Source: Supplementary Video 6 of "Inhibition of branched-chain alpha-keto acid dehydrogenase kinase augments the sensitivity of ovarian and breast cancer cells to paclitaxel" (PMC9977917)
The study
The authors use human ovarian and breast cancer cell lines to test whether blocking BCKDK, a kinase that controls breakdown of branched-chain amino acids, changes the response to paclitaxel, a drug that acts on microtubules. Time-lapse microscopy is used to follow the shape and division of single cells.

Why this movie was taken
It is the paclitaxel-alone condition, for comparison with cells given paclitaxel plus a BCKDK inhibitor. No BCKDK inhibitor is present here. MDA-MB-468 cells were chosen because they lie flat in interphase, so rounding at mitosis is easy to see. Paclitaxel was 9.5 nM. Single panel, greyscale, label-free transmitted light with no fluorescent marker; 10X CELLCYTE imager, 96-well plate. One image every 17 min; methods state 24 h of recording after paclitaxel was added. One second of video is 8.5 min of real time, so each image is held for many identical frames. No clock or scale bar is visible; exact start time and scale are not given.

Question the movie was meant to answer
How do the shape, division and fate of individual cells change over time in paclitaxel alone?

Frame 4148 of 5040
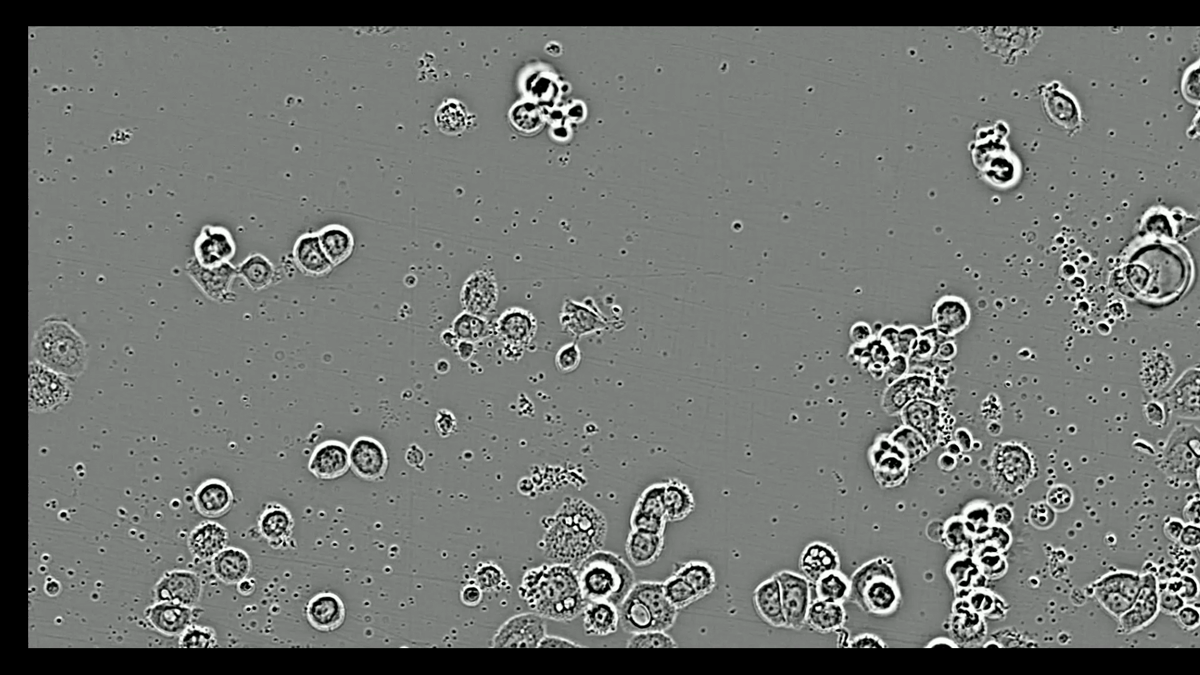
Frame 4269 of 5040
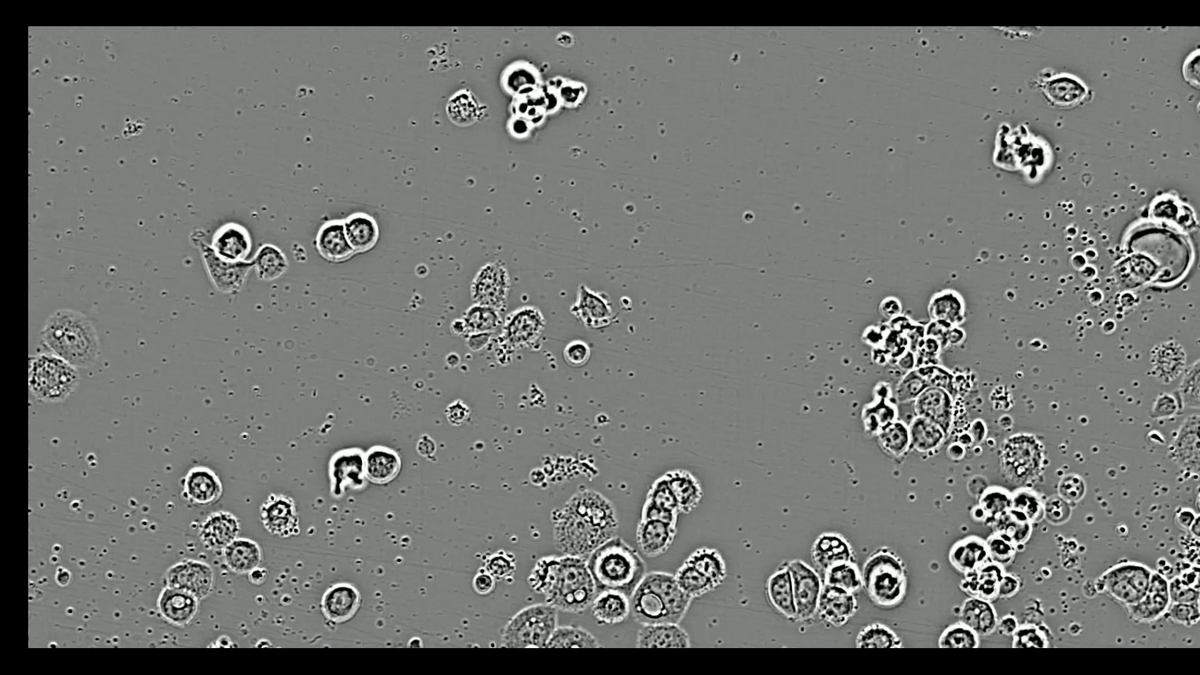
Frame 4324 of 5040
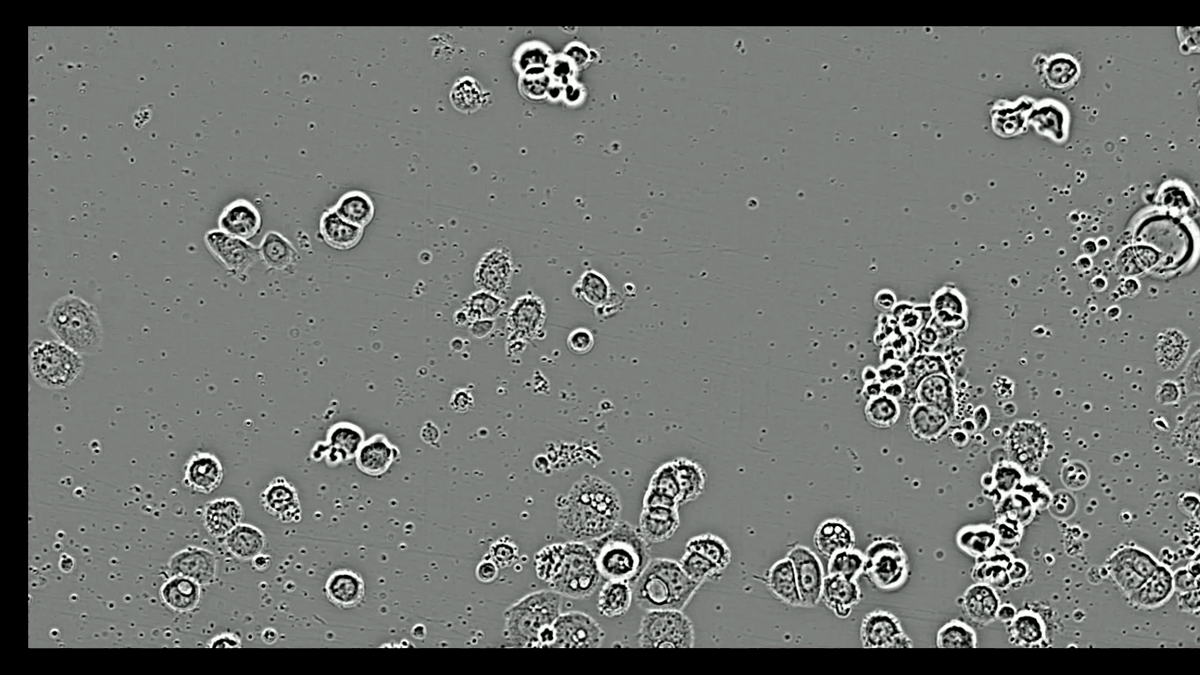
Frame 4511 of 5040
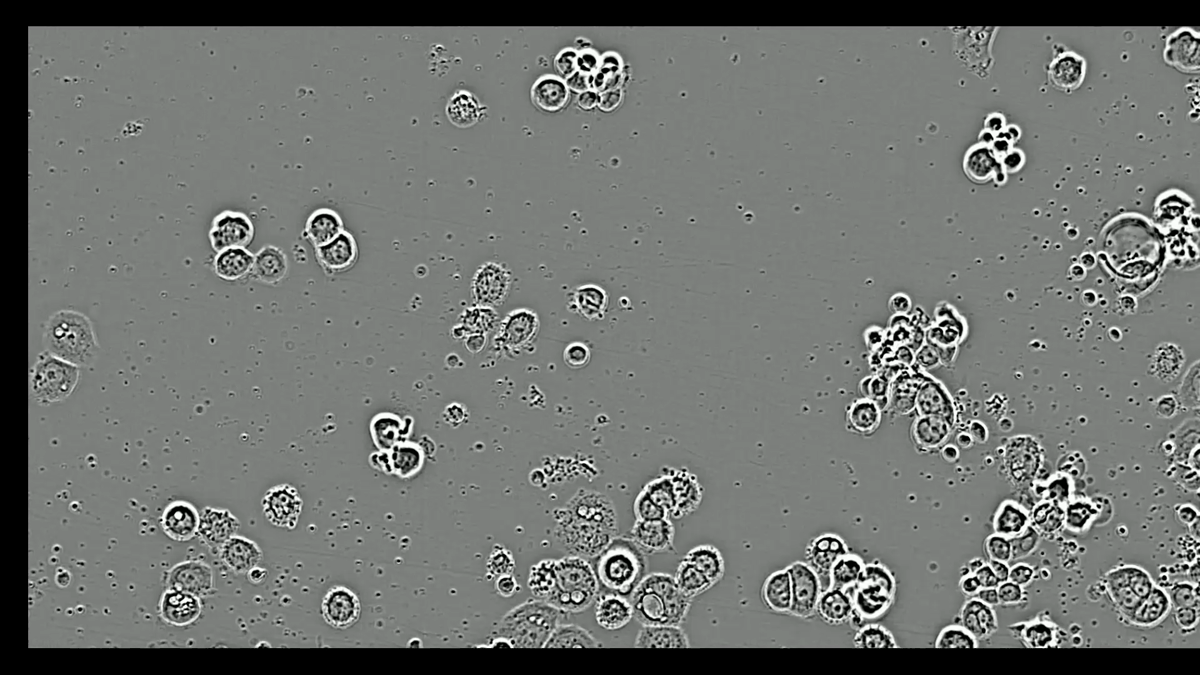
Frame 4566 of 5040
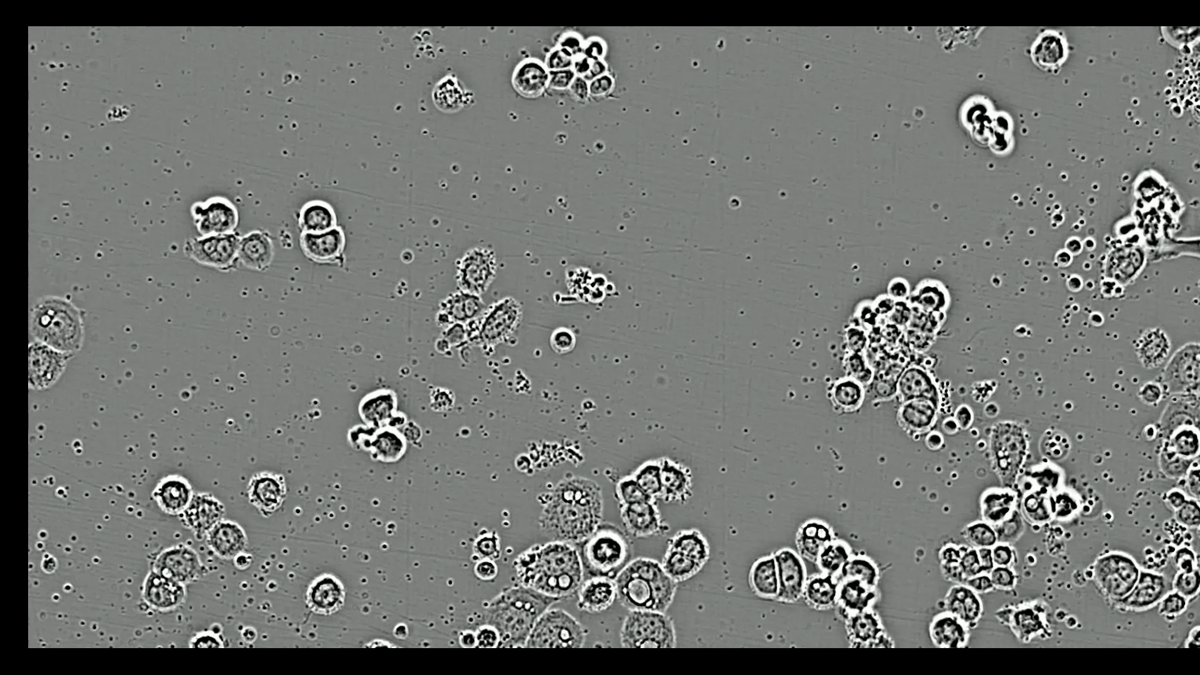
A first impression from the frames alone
Two long-rounded cells give way within one interval to many small bodies, some of which share borders and persist. Seen: both cells are smooth mottled spheres from about 3543 to 4129 (nearly 3 h). By 4148 they are replaced by a cluster of lobes beside a sphere. At 4511-4687 the lobes are separately bounded small bodies, some less refractile and sharing straight borders, and a broad sheet appears by 4929. Established: low-dose paclitaxel can cause multipolar spindles and abnormal divisions. Inference: a multi-way cleavage that left small, possibly anucleate, attached cells would fit. Persistent blebs or apoptotic bodies are the alternative.

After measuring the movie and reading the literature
Paclitaxel-held cells break into lasting small cells
In paclitaxel alone, two rounded breast cancer cells, and possibly a third neighbour, broke into lobes within one 17-minute interval and left about eight small attached bodies, most of which lasted the remaining 4 hours, which looks more like faulty division than wholesale death, though no DNA or death marker was available to prove it.

First, what cannot be shown. These movies carry no DNA, spindle or death label, no furrow is resolved at 17 minutes, and there is no solvent movie. Division rather than death, multipolarity and any role of paclitaxel are inferences.

Cells held in mitosis can die there, slip back undivided, or divide badly, and the first and last can look alike because both pass through a lobed, refractile stage. The first reader flagged one such case; I asked what became of the lobes.

The event is real. The movie is 84 distinct images. The four cells at the top centre are two pairs with nucleolus-like dots for most of the recording. The lower two lose these dots and round at about frames 3394-3808, are smooth mottled spheres at 4114, and are lobes one image later. The late sphere beside the cluster is an uninvolved neighbour, and a third, already blebbing cell becomes mixed in, so there are two or three parents.

By frames 4528-4654 there are about eight bounded bodies, 12-22 px across against 23-31 px for the possible parents, with roughly 0.79 of their volume by hand measurement. They lose refractility, some form straight walls and edge spikes, and several hold nucleus-like vesicles. About six to eight remain four hours later. Dark dots do not rise (27-38 before, 29-41 after); at one visible lysis they climb from 30-53 to 67-86 before falling again as debris disperses. A stricter count outside the cells did not discriminate.

Of five lobing or blebbing groups followed, three ended in settled cells: this one, a left-hand pair and one cell in the paclitaxel plus DCBC movie. Both cases with a single identifiable parent gave two bodies, not more, which weakens the multi-way reading. A middle pair blebbed to the end without settling, an upper-right pair is ambiguous, and one left-hand daughter probably died after about eight hours. I hold aberrant division at about 0.7, and more than two-way division of any one cell at about 0.45.

The paper counts division (about 10%) and lysis (about 19%) for this condition (fate map) and admits lysis was unconfirmed; the passages read do not describe multi-body exits. Multi-daughter division in low-dose paclitaxel is established (PMC10602348). What remains is a label-free example and a caution: in these few cells, a lobed stage was not by itself evidence of death.

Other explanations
1. Apoptotic bodies or persistent blebs: 0.2. For: black-white refractile lobes at #69-72; RU blebbed for over 2 h; bright-saturated fraction rose from 0.10-0.15 to 0.20. Against: that fraction fell to about 0.09, bodies share walls, no dispersal. RU alone may have died and supplied the smallest bodies.
2. Two-way divisions of RM, B and RU (6 daughters) plus fragments, within the main explanation: about 0.35-0.4. Favoured by the 2 of 2 single-parent cases; not separable from three-way division here.
3. Anucleate pieces pinched off by extra furrows: about 0.1; possible for the 12-16 px bodies, no DNA label.
4. Artefact (stage shift, refocus, arriving neighbours): 0.03-0.05. Still-to-still shifts were aligned, and a nearby dead cell is unchanged through the event.

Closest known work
Nearest opened: PMC10602348 (passages): paclitaxel and other microtubule drugs, time-lapse of multipolar divisions with 3 or more daughters; tripolar commonest, 5+ rare, partial cytokinesis failure frequent, death often more than 24 h later. Same: drug, abnormal division, daughters lasting hours. Differs: labelled MCF10A in the passages read. Left as new: only a label-free MDA-MB-468 example in which a lobed, death-like stage is followed by settled cells.
PMC6721694 (passages): heat-induced multipolar divisions and fusion in MCF-7 and MGC-803; different trigger.
PMC9578210 (passages): MDA-MB-468 and paclitaxel, spindle and centrosome defects; no live multi-body exit in the passages read.
PMC4444126 (abstract only): electric fields cause membrane blebbing at metaphase exit; similar lobing, different agent.
PMC3382600 (search opening only): multi-daughter division under confinement.

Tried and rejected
Texture-mask area and component count: failed when the cluster's centroid left the search circle (zeros) and did not separate target from lysis in MOESM14; replaced by a dark-dot count tested on one visible lysis in the same movie. The outside-mask version of that count was uninformative. Assigning each body to a parent from #68 to #75: rejected, cells touch and move too far in 17 min. Origin of the late sheet: not resolved. Middle pair: blebbing without settled daughters, a counter-case. Upper-right pair: blebbing for hours, then 3-4 cells; ambiguous, not counted as a repeat.

